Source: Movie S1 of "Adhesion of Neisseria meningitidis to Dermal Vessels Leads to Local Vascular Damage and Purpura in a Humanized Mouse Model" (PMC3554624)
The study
The authors graft thin human skin (about 200 µm) onto immunodeficient SCID/Beige mice to introduce human dermal microvessels, then use these mice to study how the bacterium interacts with vessels. Mice were used for infection 21–28 days after grafting.

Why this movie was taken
It is part of the basic description of the graft model. It is intravital spinning-disk confocal microscopy of the base of the skin graft in an anaesthetised mouse, seen in a skin flap kept at 37°C. Red: rhodamine-labelled UEA lectin, injected intravenously, a marker of human endothelial cells. Green: 150 kDa FITC-dextran, injected intravenously, labelling blood plasma. No bacteria are mentioned for this movie. The paper does not say what the green structures without red label are. Single panel; the printed clock runs from 0.00 to 10.00 s over 41 frames (about 0.25 s apart). Scale bar 50 µm.

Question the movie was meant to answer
Is there blood circulation in the lectin-labelled vessel of the graft, and what can be seen inside it over time?

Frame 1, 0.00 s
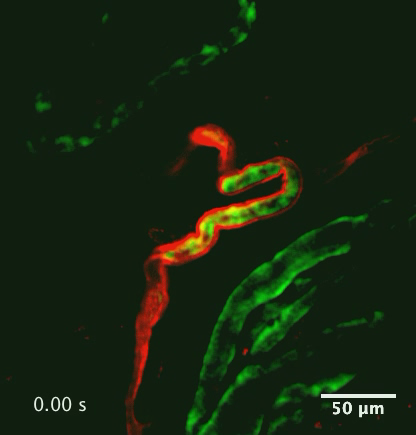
The system is a living human dermal microvessel in a skin graft. In later work with this model, graft vessels join the mouse dermal vessels and carry mouse blood (PMC8316345), so mouse blood is the likely supply here. Its wall is human endothelium, marked by UEA lectin, which binds fucose-bearing surface glycans abundant on human endothelial cells and largely absent from mouse endothelium. The 150 kDa FITC-dextran is too large to cross an intact wall readily, so it marks plasma, while blood cells exclude it and should pass as dark shapes. The movie asks whether those shapes move, which would show circulation.

At this moment the endothelium forms a tortuous tube roughly 15 µm across its lectin-labelled outer wall, with a lumen of about 10 µm, the size of a large capillary or small venule. Plasma fills its looped middle stretch. Dextran stops at the wall with no obvious halo, so the barrier appears intact here. Dark patches a few micrometres wide interrupt the plasma and are probably blood cells, mainly erythrocytes. The lectin-positive continuations at both ends show little dextran; since the lectin arrived by blood, they were probably reached, and the thin optical section may now be grazing their walls. The neighbouring lectin-negative, FITC-channel structures could be mouse vessels or autofluorescent matrix. A single frame shows a plasma-filled vessel but cannot establish flow.

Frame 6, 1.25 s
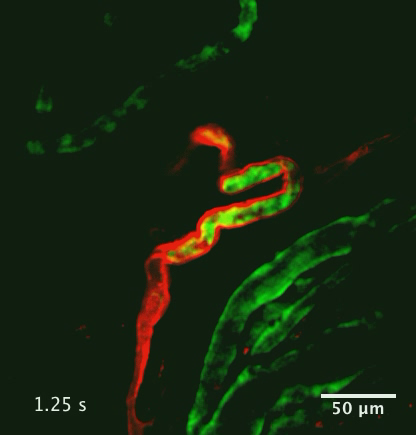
Blood is very probably circulating through the human vessel: between successive time points the dark, dextran-excluding gaps rearrange throughout the loop while the lectin-labelled wall keeps its course and calibre. Erythrocytes carried in plasma would do this, since each displaces the dextran. No single cell can be followed from one time point to the next, so the direction is unreadable; cells probably travel farther than their own spacing in 0.25 s, implying at least tens of micrometres per second. Small focus shifts, probably from breathing, also alter the signal, but alone they would not easily reshuffle the gaps inside a stable wall.

The earlier note grouped the lectin-negative structures together, but they now separate. The thin, beaded one above the loop changes its gaps just as quickly, so it is probably a perfused vessel, perhaps murine. The broad bands below largely keep their pattern, which fits matrix or slow-moving plasma better than brisk flow. Dextran still shows no visible leak.

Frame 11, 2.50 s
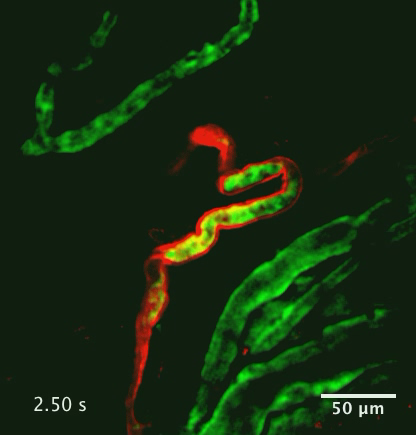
Blood keeps moving through the human loop. Its wall holds course and calibre while most cell-sized gaps in the plasma change at every time point. A gap about 6-7 µm across lies at the hairpin end of the kink at 2.25 s; by 2.50 s plasma fills most of it, leaving a smaller gap about 4 µm long within 1-2 µm of the same place. That could be the same erythrocyte cut differently or a successor, so direction remains unknown.

The lower human segment now shows plasma inside its lectin-labelled wall, as it did briefly at 1.75 s, supporting the guess that it is perfused and usually caught at its edge. Plasma signal has risen together across separate structures at 0.25, 1.00, 1.75 and 2.50 s. Such a regular joint rise fits tissue motion, probably breathing, better than a surge of flow.

The lectin-negative vessel above emerges as a continuous, branched tube roughly 12 µm wide containing dark, cell-sized gaps. My earlier note leaned too heavily on its beading as evidence of flow, since much of that came from focus. It is still probably a blood-filled, perhaps murine, vessel. The broad bands fill in but keep their outlines and remain ambiguous.

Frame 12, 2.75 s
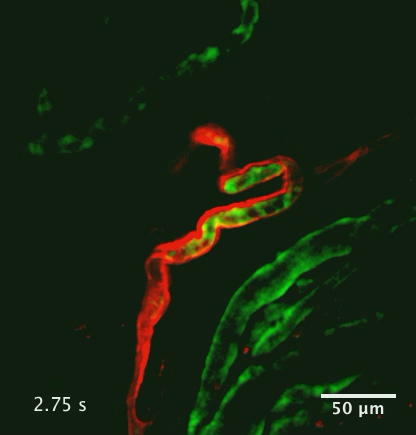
Blood cells continue to pass through the human loop. Between the kink and the hairpin, plasma at 2.75 s is broken by a row of dark gaps, each about 5-6 µm wide and roughly 8 µm apart, which cannot be matched to those at 2.50 s. Their size and spacing fit erythrocytes travelling close together in a narrow lumen, though direction and speed still cannot be read.

The overall loss of plasma signal is not evidence that flow slowed. Dextran fades at once in the lower human segment and in the lectin-negative vessel above, now reduced to fragments, while the lectin-labelled wall thickens on one side. The tissue has probably moved so that the optical section cuts nearer the vessel walls, reversing the 2.50 s shift.

The largest lectin-negative band, about 25 µm wide, now has bright margins and a darker core. A plasma sleeve around packed erythrocytes would look like this, but so would an autofluorescent tissue sheath, so its identity remains open.

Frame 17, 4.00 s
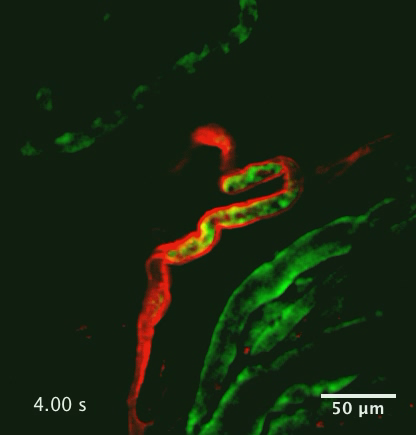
Blood cells are still streaming through the human loop, and this interval offers a useful internal control. At 4.00 s the tissue has returned close to its 2.75 s depth: the lectin-negative vessel above is again in fragments, and the lower human segment shows only a trace of plasma. The broad lectin-negative band likewise regains its bright margin and dark core, but most gaps between kink and hairpin do not return to their earlier arrangement. Tissue motion alone would restore both, so much of the loop's contents has probably been replaced by fresh erythrocytes and plasma. One exception is a gap just before the hairpin, which lies within about 3 µm of the same place at both times and at most time points between. A slowed cell, successive cells or the lumen tilting out of the section could explain it. A small plasma patch near the lower bend also recurs in place, probably reflecting lumen shape there.

Dextran dims at 3.00 s and rises across separate structures at 3.25 s and more weakly at 3.75 s, in keeping with breathing rather than pulsatile flow. The band's recurring core weakens my suggestion of packed erythrocytes, at least moving ones; fixed tissue or near-stagnant blood fits better. The endothelium keeps its calibre, with no visible dextran leak.

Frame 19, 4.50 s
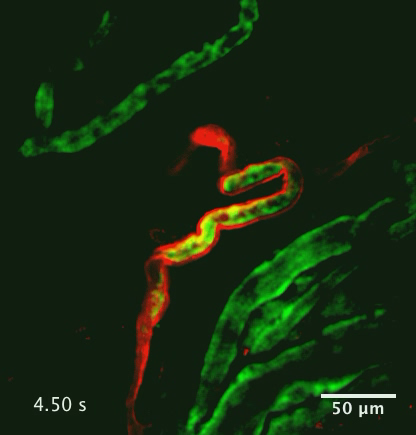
Plasma and blood cells keep moving through most of the human loop, but two spots behave differently. At the hairpin end of the kink, a dark gap roughly 6 µm wide stays within a few micrometres of the same place at 4.00, 4.25 and 4.50 s, changing in size while many gaps around it rearrange. It could be a slowed or attached blood cell, perhaps a leukocyte, or a fold or bulge of endothelium, since faint lectin signal overlies it. However, gaps also lay there at 0.25, 2.25 and 3.25 s with plasma filling the spot in between, so successive erythrocytes crossing that point are at least as likely. The gap just before the hairpin also remains, again altering its outline; lectin signal over it is much weaker, so a wall fold is less likely there.

By 4.50 s plasma also shows below the lower bend, inside the lectin-labelled wall, strengthening the case that this segment shares the loop's lumen. The lectin-negative vessel above becomes continuous and the broad band's core partly fills at the same time, so tissue shifting in depth explains this better than a surge of flow.

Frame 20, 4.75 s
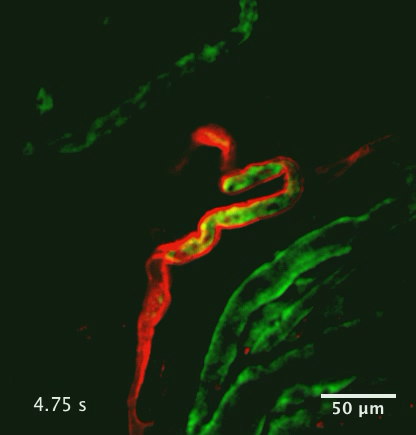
Blood cells and plasma keep exchanging in the human loop, most clearly at the kink. Plasma nearly filled the lumen there at 4.50 s; by 4.75 s dark gaps occupy its lower part and plasma is confined largely to one side, as expected if erythrocytes have moved in. Part of this loss may come from a depth change, so the swap alone does not measure flow.

The seemingly fixed gap on the hairpin side of the kink has nearly filled. What remains is a smaller, paler gap about 3 µm away, which weakens my suggestion of a firmly attached cell or endothelial bulge; successive erythrocytes now seem at least as likely, though an attached cell could have left the optical section.

Plasma fades together in the lower human segment and the lectin-negative vessel above, while the broad band's dark core returns. This again fits tissue movement, probably breathing, rather than interrupted flow. The endothelium keeps its course, without visible dextran leak.

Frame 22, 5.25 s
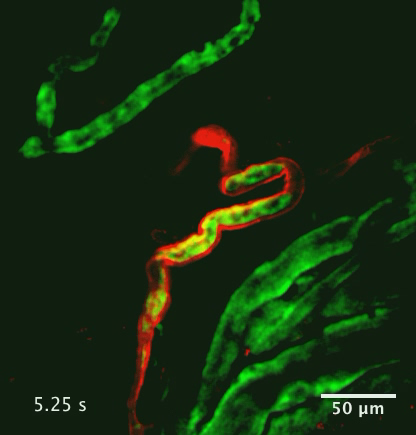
Blood keeps exchanging in the human loop, and the first quarter-second shows this best because the tissue changed depth little. Between 4.75 and 5.00 s the broad lectin-negative band holds its pattern, while gaps between kink and hairpin rearrange and plasma gathers at the hairpin bend. The remaining fragments in the lectin-negative vessel above also rearrange, modestly supporting moving blood cells there too.

By 5.25 s that vessel and its side branch refill, as does the broad band, while the human wall slides sideways by about 1 µm, direct evidence that the tissue moves. Since 2.50 s such joint rises have come every 0.5-0.75 s. Breathing could do this, since anaesthetised mice can breathe 140-230 times a minute (PMC8222234), although sampling every 0.25 s may misreport so fast a rhythm. Plasma now also extends into the narrow lower human segment, further supporting a continuous lumen. The hairpin bend instead goes dark, although its faint lectin outline does not change. Plasma there has probably left the optical section as the tissue shifts; packed erythrocytes are an alternative.

Small FITC patches appear just outside the lower wall, but with this depth change, neighbouring tissue seems likelier than a leak.

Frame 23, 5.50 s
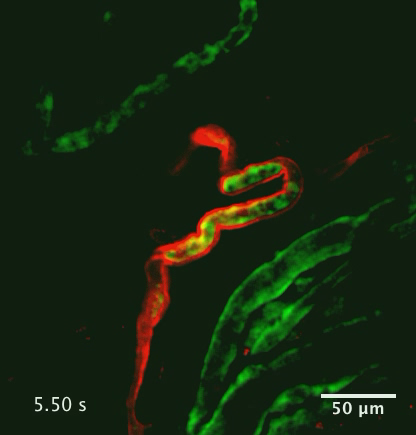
Blood keeps flowing through the human loop while the tissue sinks back to its other depth. Dextran breaks into fragments in the lectin-negative vessel above, fades in the lower human segment, and leaves the broad band with its bright margin and dark core, which again fits breathing rather than a stop in flow. Within the loop, the arm above the hairpin now carries a row of dark, cell-sized gaps, and the gaps toward the kink have rearranged, probably as new erythrocytes arrive.

Plasma reappears in part of the hairpin bend as the tissue returns to this depth, which fits the bend having left the section at 5.25 s. However, its outer lectin outline was equally faint at both times and gives no independent sign of tilt, so passing, packed erythrocytes remain possible. A faint plasma streak inside the upper lectin-positive continuation modestly supports perfusion there.

The FITC patches outside the lower wall have vanished. Leaked 150 kDa dextran would be unlikely to clear within 0.25 s, so these were probably neighbouring tissue brought briefly into focus.

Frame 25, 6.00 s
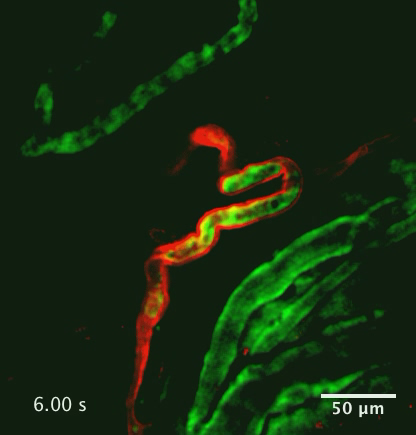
Blood cells keep passing through the human loop. At 5.75 s the arm between kink and hairpin holds long, axially stretched gaps, with plasma concentrated near the kink. By 6.00 s these are replaced by smaller gaps and a sharply bounded, round one about 6 µm across just before the hairpin. Its outline fits an erythrocyte seen face-on, though a small leukocyte is possible. A gap has occupied this place, in changing shapes, at most earlier time points, so the spot may also hold cells longer or leave the section there. The stretched gaps could be erythrocytes in file or blurred by their motion, so they give no reliable speed, and direction is still unreadable.

The lectin-negative vessel above stays fragmented at 5.75 s, then becomes continuous at 6.00 s as the broad band fills and plasma widens in the lower human segment. This comes 0.75 s after the last joint rise, matching the proposed breathing rhythm. Small FITC specks also return beside the lower human wall, which strengthens the reading that they are neighbouring tissue brought into focus rather than a leak. The upper hairpin remains dark even now, so tilt cannot be dismissed.

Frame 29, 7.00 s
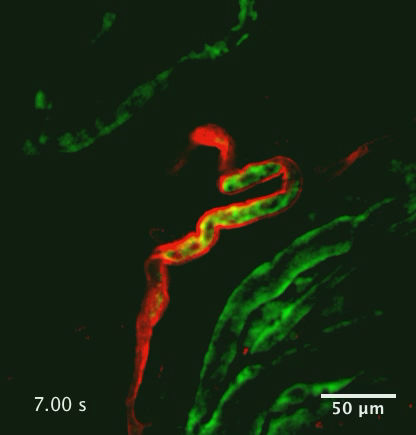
Blood cells keep exchanging in most of the human loop, but the place beside the hairpin empties of gaps only briefly. By 6.25 s the sharply bounded round gap has given way to a larger, irregular one that overlaps its place, centred a few micrometres toward the hairpin, and a gap still lies near there at 6.50 s. Plasma partly fills the spot only at 6.75 s, before an irregular gap returns at 7.00 s. One cell drifting slowly and turning could do this, as could successive cells; because the outline changes each time, the two cannot be separated and direction stays unknown.

Plasma partly fades in the lectin-negative vessel above at 6.50 s, returns at 6.75 s and breaks up again by 7.00 s, as tissue moves in depth. The upper human continuation instead gains a plasma streak at 6.50 s and a faint one at 7.00 s, as at 5.50 s, so its lumen probably meets the section only at this depth.

The upper hairpin stays nearly dark all second while cells exchange beside it, favouring an out-of-section bend over passing packed erythrocytes. A dark patch low in the broad band also keeps its place, fitting fixed tissue or stagnant blood.

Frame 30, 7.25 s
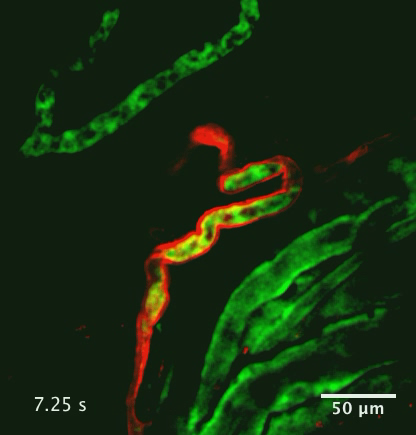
Blood cells keep exchanging in the human loop. The two gaps below the kink at 7.00 s have largely filled with plasma, while a dark, axially stretched gap now sits in the kink and another lies partway toward the hairpin. The endothelium barely shifts, so erythrocytes have probably moved through, though none can be matched and direction remains unknown.

Plasma also returns across the lectin-negative vessel, the lower human segment and the broad bands together, fitting another depth shift. It follows the 6.75 s rise by only 0.5 s, whereas most earlier rises came about 0.75 s apart. The breathing may have quickened, or a faster motion may be sampled too coarsely to show its true rate.

The lectin-negative vessel now joins its side branch and is packed with gaps about 4-6 µm wide, strongly supporting a blood-filled lumen. The largest band fills smoothly without such gaps, favouring matrix, though fast cells blurred during exposure could look similar. Its low dark patch persists, as fixed tissue or stagnant blood would.

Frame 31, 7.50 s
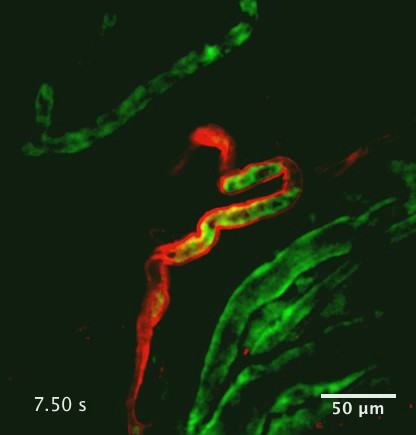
Blood cells keep exchanging in the human loop. Plasma now fills most of the kink, where a stretched gap sat at 7.25 s, and a rounder gap lies about 8 µm away at its hairpin end. If this is the same erythrocyte, it moved at roughly 30 µm/s toward the hairpin, but neighbouring gaps also rearranged, so a different cell is equally possible. In the arm beyond the hairpin, a gap about 8 µm long has appeared where plasma dominated.

Dextran fades together in the lectin-negative vessel, the lower human segment and the broad bands, again fitting a depth shift. A plasma spot inside the far lower end of the human segment, seen on and off since 2.50 s, instead stays bright, modestly supporting perfusion there.

The lectin-negative vessel's side branch now shows a plasma rim around a dark centre. Because this probable vessel resembles the largest band's bright margin and dark core, that pattern cannot exclude a vessel, and I leaned too far toward matrix. The band's low dark patch lengthens but stays in place.

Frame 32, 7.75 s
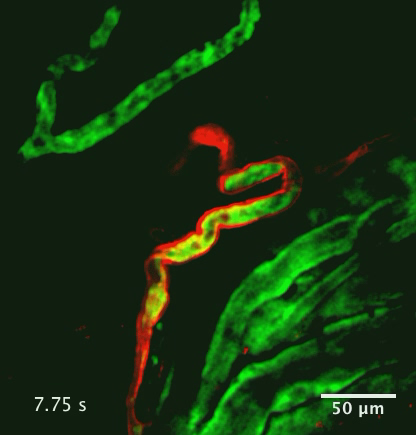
Blood cells keep exchanging in the human loop. Plasma has cleared the round gap at the kink's hairpin end, while a stretched gap now lies within the kink and a rounder one about 10 µm toward the hairpin. Either could be the earlier cell, implying opposite directions, so my tentative 30 µm/s toward the hairpin should not be relied on.

Dextran rises together in the lower human segment, the lectin-negative vessel and the broad bands, again fitting a depth shift. A thin plasma streak now runs inside the narrow lower human segment, strengthening the case for a continuous lumen. The lectin-negative side branch fills with cell-sized gaps and leads toward another vessel-like fragment, suggesting a wider blood-filled network.

Joint rises now fall at 6.75, 7.25 and 7.75 s; breathing could do this, but sampling every 0.25 s cannot exclude a faster rhythm. The largest band's low dark patch shrinks to a small spot in place, still fitting fixed tissue or stagnant blood.

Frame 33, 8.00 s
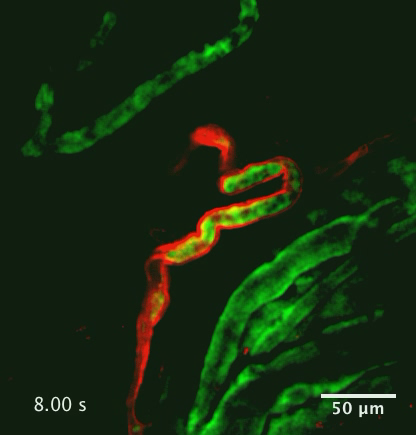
Blood keeps passing through the human loop, and plasma now shows in the outer hairpin bend, broken by small gaps, so the two arms probably share one open lumen. The upper bend was almost empty of dextran at 7.75 s. It may have moved into the optical section, since plasma also returns to the upper human continuation, as at 5.50 and 6.50 s. The upper bend stayed nearly dark at 6.50 s, however, so depth may not be the whole cause, and passing erythrocytes could also contribute.

Plasma replaces the stretched gap in the kink, while several small, cell-sized gaps occupy the arm toward the hairpin, one of them about 5 µm long at the kink's hairpin end, near where a gap sat at 7.75 s. None can be matched, so direction remains unknown.

The lectin-negative vessel dims, breaks from its side branch and loses its far fragment, while the largest band regains its dark core, again fitting a depth shift. The FITC specks beside the lower human wall vanish together with the thin plasma streak inside it, further favouring neighbouring tissue over leaked dextran.

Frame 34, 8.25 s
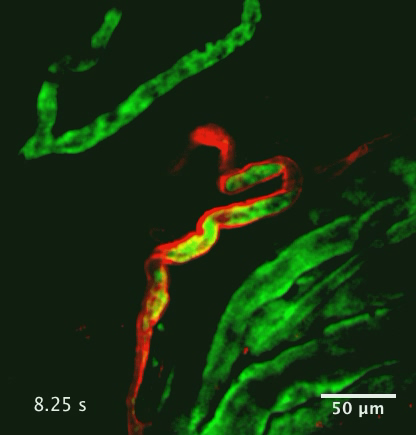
Blood cells keep exchanging in the human loop: plasma now fills the kink almost evenly, while the dark gap at its hairpin end has grown to about 10 µm long, roughly twice its length at 8.00 s. Erythrocytes arriving there could do this, but gaps have sat near this spot since 7.75 s and faint lectin signal overlies it, so an endothelial fold remains possible. Direction is still unreadable.

Plasma leaves the outer hairpin bend and the upper human continuation together, which favours depth over passing erythrocytes as the main reason the bend darkens. Meanwhile plasma extends up the lower human segment toward the lower bend, and the lectin-negative vessel rejoins its side branch with cell-sized gaps inside. The FITC specks beside the human wall return too, again as neighbouring tissue would.

Joint rises have now come every 0.5 s since 6.75 s. Rapid breathing could produce this, but with sampling every 0.25 s, so could an undersampled heartbeat.

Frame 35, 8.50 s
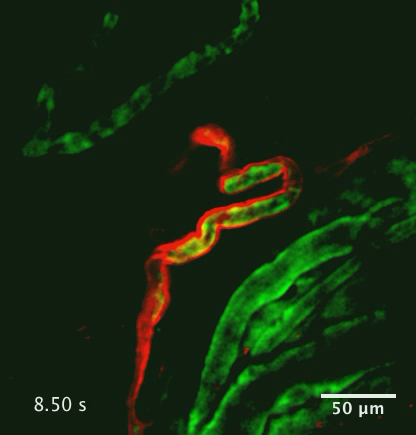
Blood cells keep exchanging in the human loop. The kink was almost evenly plasma-filled at 8.25 s, but now holds a narrow dark gap along its axis with thin plasma on either side. This fits erythrocytes travelling centrally within a plasma layer, as is known from other small vessels. The gap at the kink's hairpin end stays nearly in place while its neighbours rearrange. Successive cells could still produce it, but an endothelial fold gains some support.

The lectin-negative vessel breaks into dim fragments, plasma recedes in the lower human segment, and the FITC specks beside it almost vanish, again fitting a depth shift. The broad band stays bright but regains its darker core. The fall continues the 0.5 s alternation without revealing its source.

Plasma returns to the upper human continuation, yet the outer hairpin bend stays largely dark. My 8.25 s note therefore leaned too heavily on depth to explain that bend; passing erythrocytes may contribute.

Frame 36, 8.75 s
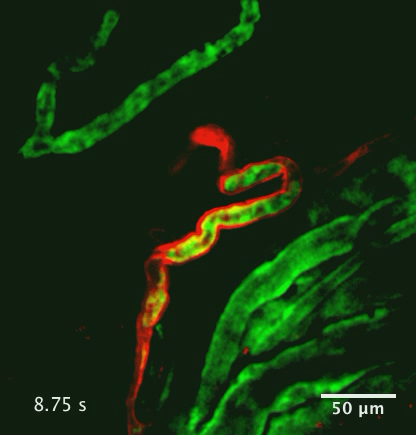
Blood cells keep exchanging in the human loop. The narrow axial gap in the kink has given way to plasma broken by smaller gaps, and those toward the hairpin have rearranged. The gap at the kink's hairpin end is smaller and paler and its centre has shifted by about 3 µm, but a gap has now lain near this place at every time point since 7.75 s. This gives only modest support to an endothelial fold, because a fixed fold should change less; successive or briefly slowed blood cells remain possible.

The lower human segment now gives a clear view of a lumen: plasma with small dark gaps fills its wider part, and a thin streak continues into the narrow part, so blood cells probably pass there too. The lectin-negative vessel becomes continuous, and at its side-branch junction plasma rings a dark centre about 6 µm wide, either a blood cell or a gap between the branches. These joint rises and the returning FITC specks extend the 0.5 s alternation, again fitting a depth shift.

Plasma leaves the upper human continuation yet reaches slightly farther into the hairpin bend, so depth alone does not explain the bend.

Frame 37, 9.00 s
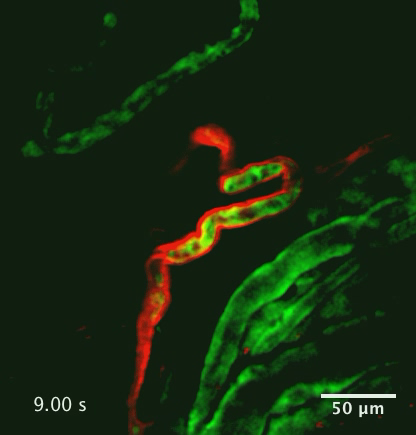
Blood cells keep exchanging in the human loop. Plasma now runs through the kink, and below it a short row of small, dark gaps replaces the more continuous plasma of 8.75 s, as erythrocytes in file would look. Plasma also largely fills the seemingly fixed spot at the kink's hairpin end, while a larger, stretched gap lies more than 10 µm farther toward the hairpin. The two gaps cannot be matched, so direction stays unknown, but the filling weakens the endothelial fold I favoured at 8.75 s.

The lectin-negative vessel fragments again, with plasma strands flanking dark cores in places and two thin lines left in its side branch, as a blood-filled tube cut off-centre could show. Its dark junction centre only shifts and opens, so cell or inter-branch gap remains undecided.

Plasma fades in the lower human segment, returns faintly to the upper continuation and leaves the broad band with a darker core, extending the 0.5 s depth alternation.

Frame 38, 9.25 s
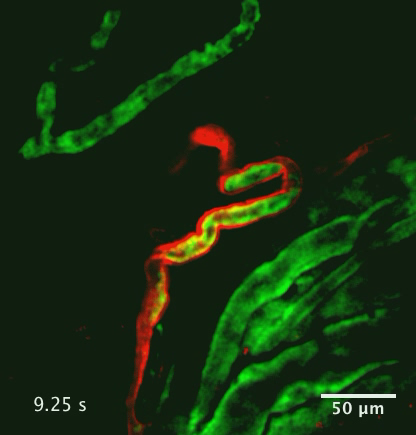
Blood cells keep exchanging in the human loop, and their gaps now run mostly along the vessel axis. In the arm beyond the hairpin, the separate gaps of 9.00 s give way to a stretched dark core bordered by plasma, and a narrow axial gap returns to the kink. Erythrocytes travelling centrally, or blurred by their motion during exposure, could both look like this. The large gap toward the hairpin and the row below the kink are also replaced, but no cell can be matched, so direction stays unknown.

The lectin-negative vessel refills and rejoins its side branch through a plasma-filled neck about 5 µm wide. A notch between branch and main vessel opens to the surrounding tissue, modestly favouring an inter-branch gap over a blood cell for the dark junction centre.

Plasma lengthens in the lower human segment, mainly along one side, and the FITC specks return, continuing the 0.5 s depth alternation. The outer hairpin bend stays largely dark.

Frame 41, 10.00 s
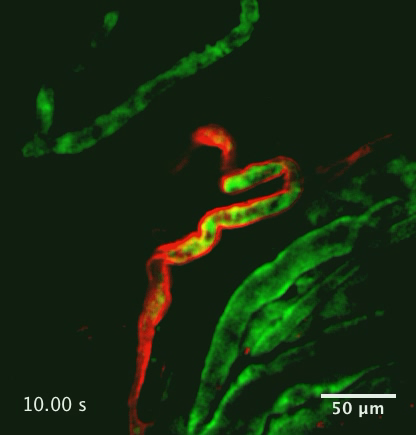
Blood cells keep exchanging in the human loop to the end of the movie. By 10.00 s small dark gaps, a few micrometres wide, line the arm between kink and hairpin, replacing the pattern of 9.25 s, as erythrocytes in file would. The gap just before the hairpin is dark again, as at most time points in the movie, so cells may linger there or the lumen may leave the section. An axial gap lies in the kink again, probably a new arrival, though the tight bend may favour that arrangement.

The upper human continuation gains plasma at 9.50 and 10.00 s and loses it at 9.75 s, just when the lectin-negative vessel, its side branch and the lower human segment fill. This opposite behaviour fits tissue moving in depth, with the 0.5 s alternation still unexplained. The FITC specks reach their brightest at 9.75 s and nearly vanish by 10.00 s, as neighbouring tissue would, not leaked dextran.

Over 10 s the endothelium holds its course and calibre without visible dextran leak. Together with repeated rearrangement of the gaps, this strongly supports circulation through the human vessel, but direction and speed remain unmeasured, and the broad bands unidentified.

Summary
A human dermal microvessel in the graft, walled by UEA lectin-positive endothelium and probably supplied by mouse blood, carries plasma and blood cells. Dextran fills its tortuous lumen, about 10 µm across within a wall roughly 15 µm wide, while cells that exclude dextran, probably mostly erythrocytes, leave dark gaps. From 0.00 to 10.00 s most gaps rearranged at every time point, while the wall kept its course and calibre. Two places held gaps repeatedly: just before the hairpin, at most time points, and at the hairpin end of the kink. Plasma also appeared in the lower human segment, for example at 4.50, 8.25 and 8.75 s, suggesting a continuous lumen. Joint rises and falls of plasma signal across separate structures, mostly about every 0.75 s until 6.00 s and every 0.5 s from 6.75 s, fit tissue moving in depth rather than pulsatile flow. Structures such as the lectin-negative vessel also brightened gradually while the loop changed little, so the tissue probably drifted in depth too. No clear dextran leak appeared: FITC specks beside the wall came and went within 0.25 s, as neighbouring tissue passing through focus would.

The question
Yes, blood very probably circulates through the lectin-labelled vessel, and its lumen contains plasma and moving blood cells. The movie answers clearly that the contents exchange, but only partly how they flow. Apart from a fixed average pattern, gap patterns 0.25 s apart resembled each other almost no more than unrelated ones, so most cells moved on between time points. The clearest moments are 4.75-5.00 s, when gaps rearranged while the broad band kept its pattern, and 2.75 versus 4.00 s, when the depth was similar but most gaps differed. The kink shows this too, nearly filled with plasma at 8.25 s but holding an axial gap at 8.50 and 10.00 s. No cell could be matched securely between time points, so direction and speed remain unknown. In later work with this model the graft vessels join mouse vessels (PMC8316345), but the movie does not show the supply route.

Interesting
1. The lectin-negative branched vessel, about 12 µm wide, contains cell-sized gaps (4.50, 8.25 s), so mouse vessels may be perfused beside human ones. A blood-filled lumen is likely, mouse origin only plausible. Species-specific CD31 staining and three-dimensional imaging would test origin and connections.

2. Two places favoured gaps. The one just before the hairpin was dark at about 36 of 41 time points, with changing outline; the one at the kink's hairpin end lingered at 4.00-4.50 and 7.75-8.75 s but largely filled at 4.75 and 9.00 s. Briefly slowed cells, successive erythrocytes, an endothelial fold at the kink, or a lumen leaving the section near the hairpin could explain them; my confidence in any one is low. Leukocyte labelling with fast volumetric imaging would separate them.

3. Dark cores bordered by plasma (8.50, 9.25 s) may reflect erythrocytes travelling centrally, which could influence how circulating bacteria reach the endothelium. Averaged over the movie, the lumen centre was about 30% dimmer than the plasma margins in the stretches on either side of the kink. Motion blur along the axis alone would not produce this, but the recurrent gaps contribute and the arm beyond the hairpin lacks two such margins, so confidence is moderate. Labelled erythrocytes and fluorescent microspheres, imaged with millisecond exposures and followed by high-speed tracking, would measure cell position, plasma layer and velocity.

